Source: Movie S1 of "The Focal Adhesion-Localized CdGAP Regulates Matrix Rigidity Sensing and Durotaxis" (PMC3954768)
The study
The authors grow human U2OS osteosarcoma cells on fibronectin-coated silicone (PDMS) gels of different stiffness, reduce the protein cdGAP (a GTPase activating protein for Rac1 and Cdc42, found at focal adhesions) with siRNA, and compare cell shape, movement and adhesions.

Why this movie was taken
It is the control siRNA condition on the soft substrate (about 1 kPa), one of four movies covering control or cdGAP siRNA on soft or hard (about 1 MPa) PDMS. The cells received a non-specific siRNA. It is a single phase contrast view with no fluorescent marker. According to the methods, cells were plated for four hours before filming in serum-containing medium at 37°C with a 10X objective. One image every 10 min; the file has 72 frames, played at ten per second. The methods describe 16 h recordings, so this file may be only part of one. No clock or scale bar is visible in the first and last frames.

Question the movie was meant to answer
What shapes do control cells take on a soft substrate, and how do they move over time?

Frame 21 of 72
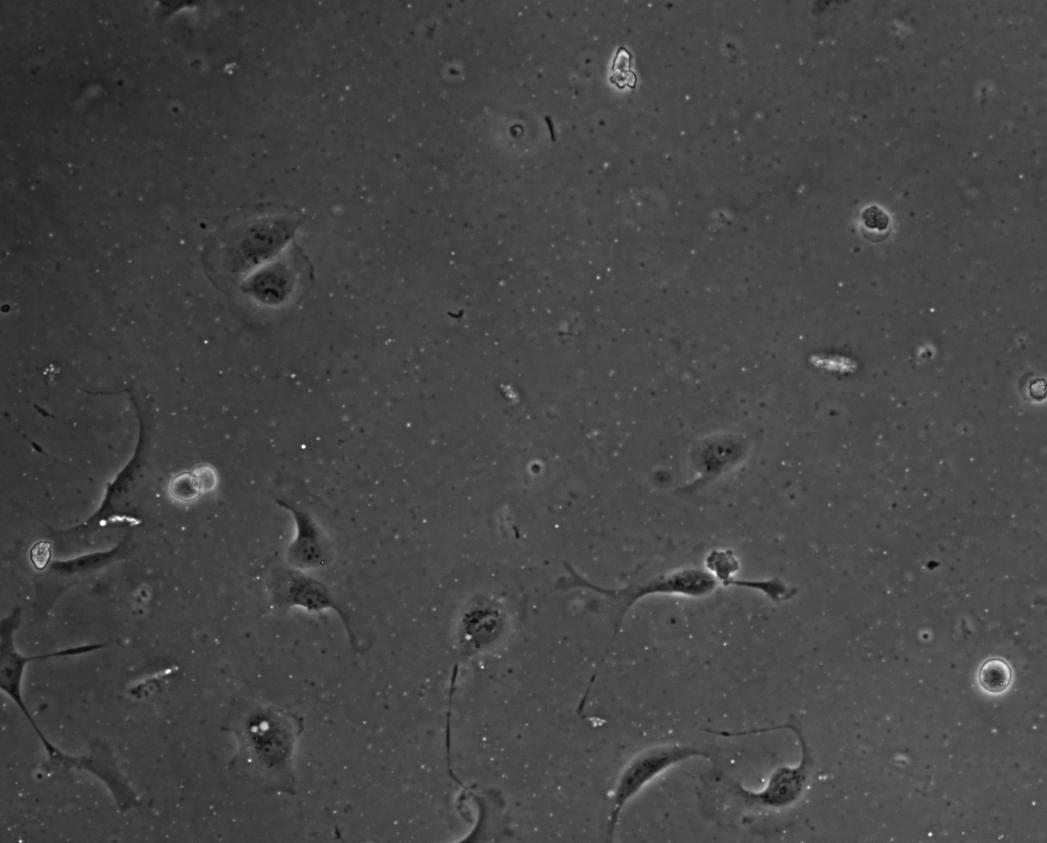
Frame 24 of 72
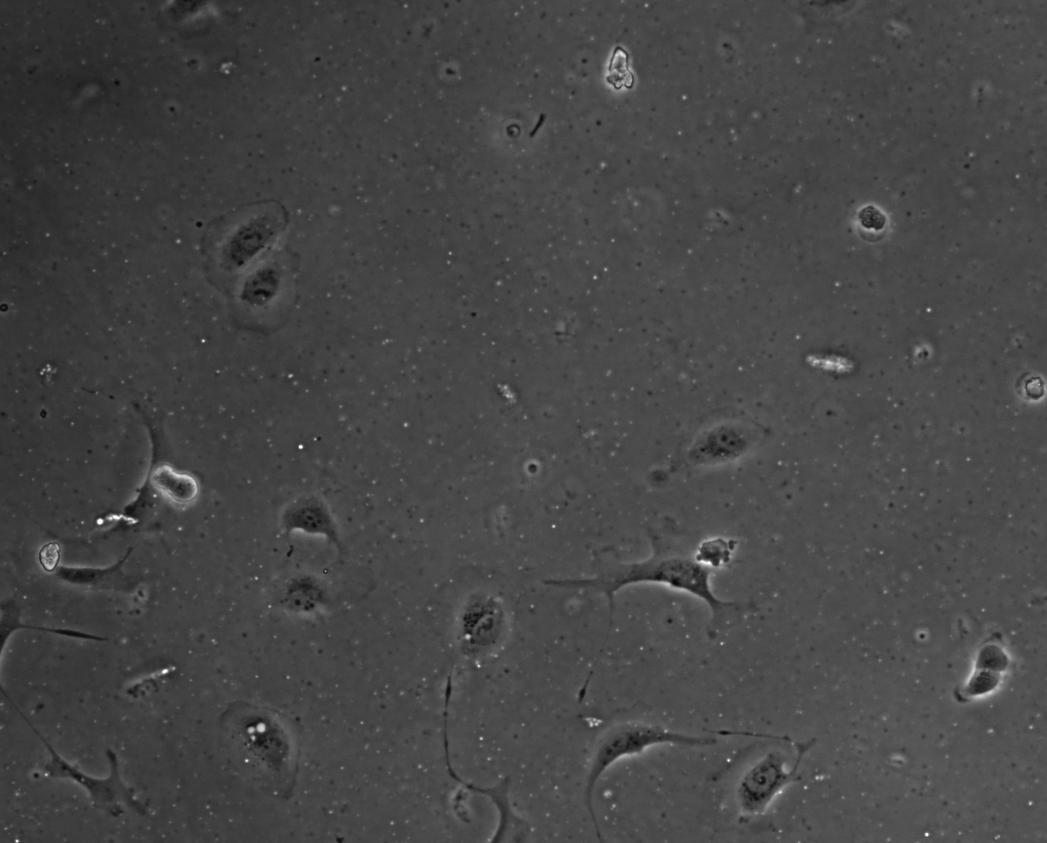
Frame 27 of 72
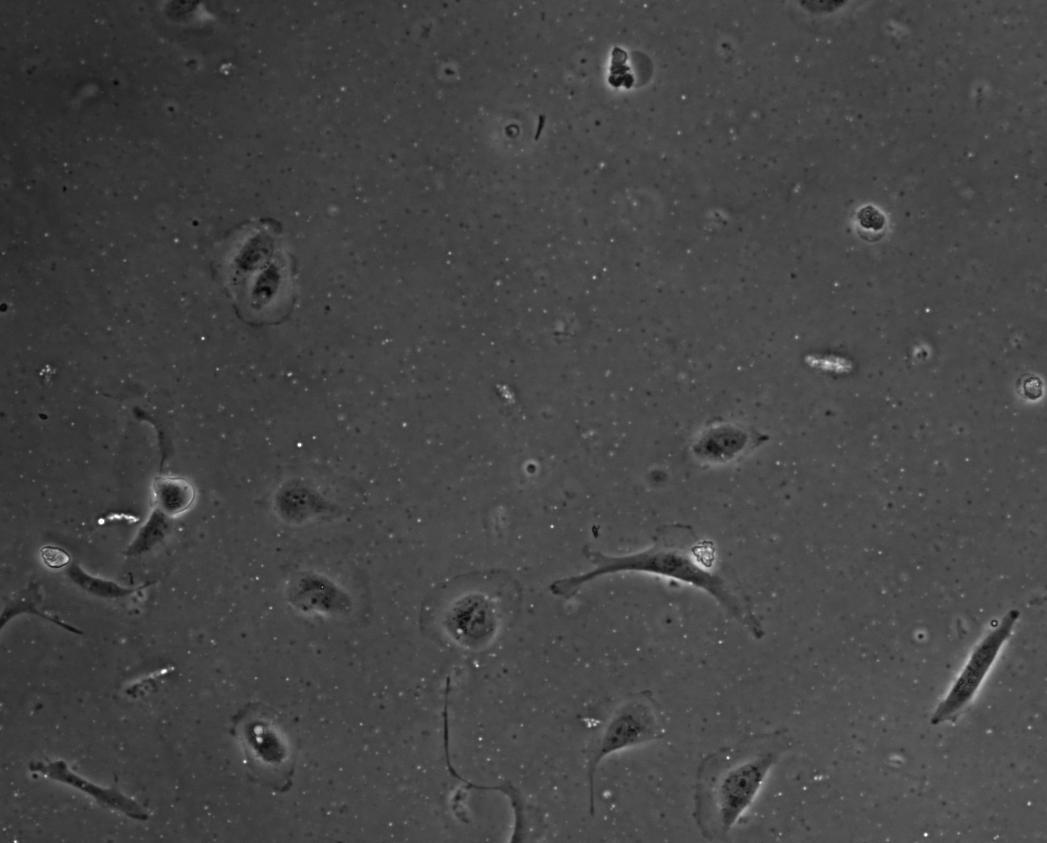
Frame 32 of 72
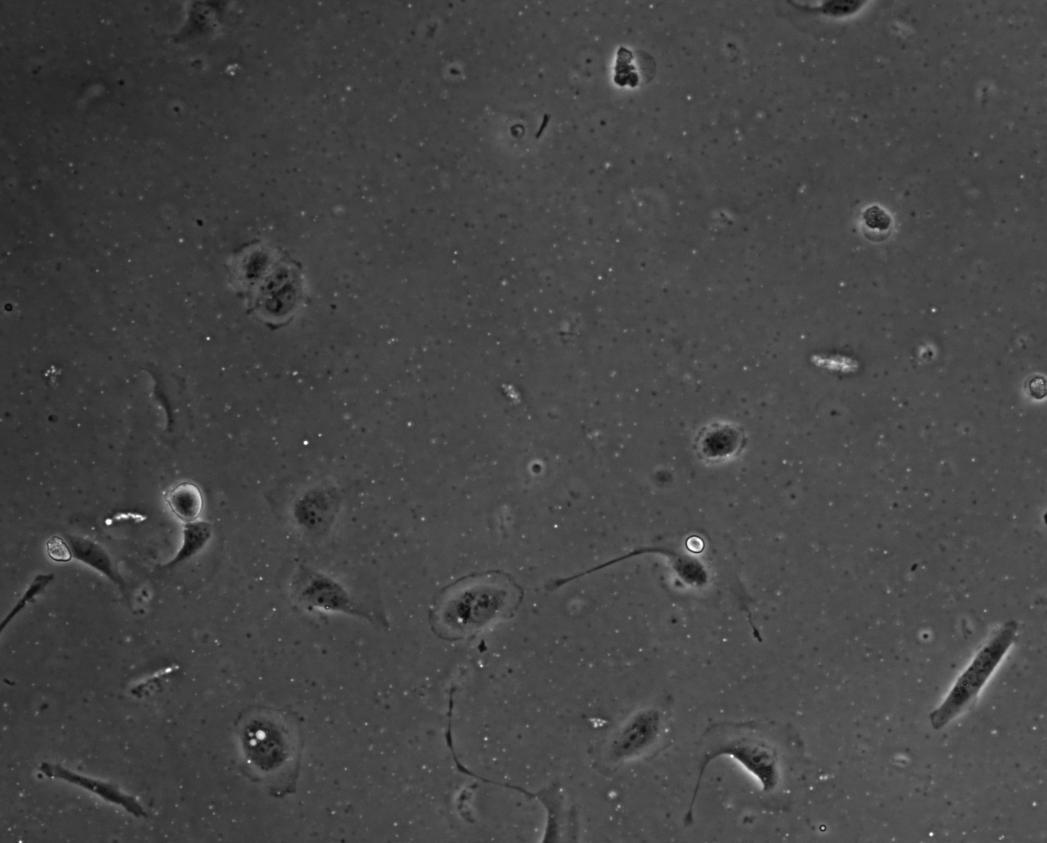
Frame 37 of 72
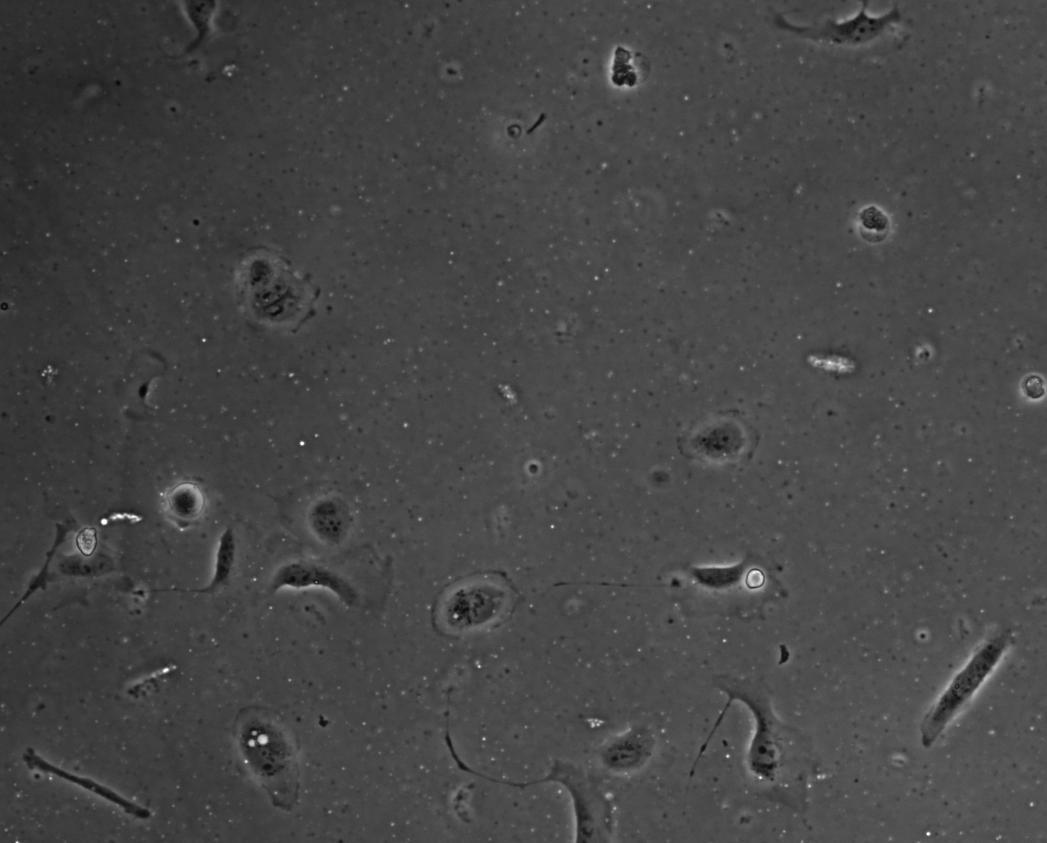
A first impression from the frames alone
Cleaved lobes close into a smooth sphere, spread as one two-bodied outline and split hours later: overlapping daughters or furrow regression followed by traction-driven fission. Two lobes at frame 21 lose their cleft by about frame 27. One smooth sphere persists to frame 37, and one lamella-ringed outline spreads from frame 38-39. Two dark bodies become clear inside it by frames 55-59, a faint boundary appears by 65-67, and a straight bright gap opens at 68. The notes concluded that these were overlapping daughters, but the frames do not exclude a regressed furrow and a binucleate cell later pulled in two. Traction-mediated fission of binucleate cells is known in other systems. Either reading is interesting: sealed daughters hiding within one outline for nearly 8 h, or a late second route to cell separation.

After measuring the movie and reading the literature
Newborn sister cells hide inside one outline
In one dividing cell on a soft gel, the two new halves closed up into what looked like a single ball for nearly two hours, then shared one outline, and parted along a straight line almost eight hours after cleavage.

The test that would settle this case, a membrane or cytoplasmic tracer, does not exist for this movie. The substitute I ran, a filter for a dividing line in frames 46-67, failed: focal scores of 13-35 overlap those of single cells, 8-30. So the sequence is confirmed and its cause is not.

What is seen, in one cell: a control U2OS cell on soft silicone cleaves into two lobes at frame 21. The lobed outline shortens from an aspect ratio of 1.75 at frame 23 to 1.10 at 28, and a smooth sphere persists to 37. Its ring radius, 15.5-17.2 px, slightly exceeds the mother's 14.8; a lone half-volume daughter would be about 11.7 px. So the material of both daughters is in it. The body spreads behind one rim, a seam appears at 66-67, and about 7.8 h after cleavage a straight bright gap opens at 68-69, above every single-cell frame measured.

What is inferred: two daughters pressed together or stacked, about 70%. The parting is straight and quick, follows a seam and draws out no neck. In the same movie the bottom-right pair closes into a capsule and regains its line within about an hour, and in one upper-left event two cells look like one ball. By eye, two bodies already seem to wrap round each other at 46-54.

What counts against it: the sphere is featureless and mother-sized, as a regressed furrow would also give. Of four readable divisions in this movie, three lose or nearly lose their divide, one keeps it, and only the focal one makes a lasting smooth sphere. Regression followed by fission therefore stays at about 22%.

In other movies, one of four shows closing and late parting: a hard-gel control pair that separates after about 4-5 h. The behaviour is thus not restricted to soft gel. One traced cdGAP-depleted division on each gel parted within about 30-40 min, too few to claim an effect.

The source paper does not discuss division in text, Figures 1-4 or Figure S1. The nearest opened paper, PMC5823655, reports fibroblast daughters that stay joined for hours and part by tension, more slowly on soft matrix; PMC6702736 and PMC4571092 are close relatives. What is left as new is a single undisturbed example with a one-sphere stage. Its main use is a caution: an outline in such movies may hold two cells. Whether that affected the paper's measurements is untested.

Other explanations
Rival 1: true furrow regression to a binucleate cell, then traction-driven fission at 65-68. About 22%. For: cleft fully lost for about 100 min; sphere size; no measurable divide before the seam at 66-67; soft gels cause late furrow regression in dermal fibroblasts (PMC4571092). Against: straight full-width parting without a neck; other pairs that close up regain a line; PMC5823655, citing Choudhary 2013, gives fission of binucleate human cells as about 2% per cell cycle. An uncut midbody bridge later broken by tension is a variant of the favoured reading and cannot be tested here. Rival 2: the sphere is one daughter plus the neighbour. Under 5%: the neighbour touching it crawls off intact by 35, and the sphere is too big for one daughter. Rival 3: focus or frame artefact. About 1%: nearby cells and specks stay sharp and no frames repeat.

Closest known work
Nearest opened: PMC5823655. Human fibroblasts held in suspension for 3 h and replated stay joined for hours and part by tension; over 95% by 9 h on 64 kPa, 40% on 0.5 kPa. Same: delay of hours, parting as cells spread. Differs: forced detachment, marker data, no single-sphere stage described in the passages read. PMC6702736 (opened): same group; septin-held bridge, readhered cells part by 'cytofission' after about 5-9 h, Ras cells in 20-40 min. PMC4571092 (opened): dermal fibroblasts on 1.6 kPa gels stay joined by midbodies, then about 23% fail and become binucleate; differs in ending in fusion. PMC3741384 and PMC5702049: abstracts only. Choudhary 2013: seen only as cited in PMC5823655. Left as new: one U2OS example, undisturbed in ordinary culture, whose halves pass through a smooth single-sphere stage before parting at 7.8 h.

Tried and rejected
Line-ridge filter for an early divide: came out against the claim. Focal 46-67 scored 13.4-35.0; 3 of 12 frames from presumed single cells scored 23.8-29.6, within that range, so the filter does not discriminate (visible pairs 23.7-81.7, 7 of 7). An early divide at 46-54 is therefore by eye only. Threshold masks failed at 29 and 37 and the ring fit at 20, 29 and 37. The outline measure failed for the middle pair because the seed was off target. A fixed-position kymograph was rejected because a bright speck lies at the cleft. Soft-gel specificity rejected: the hard-gel control pair also stayed together about 4-5 h. A cdGAP effect on parting time was not claimed: one division per condition. Five further literature searches found no description of sisters closing into one sphere.

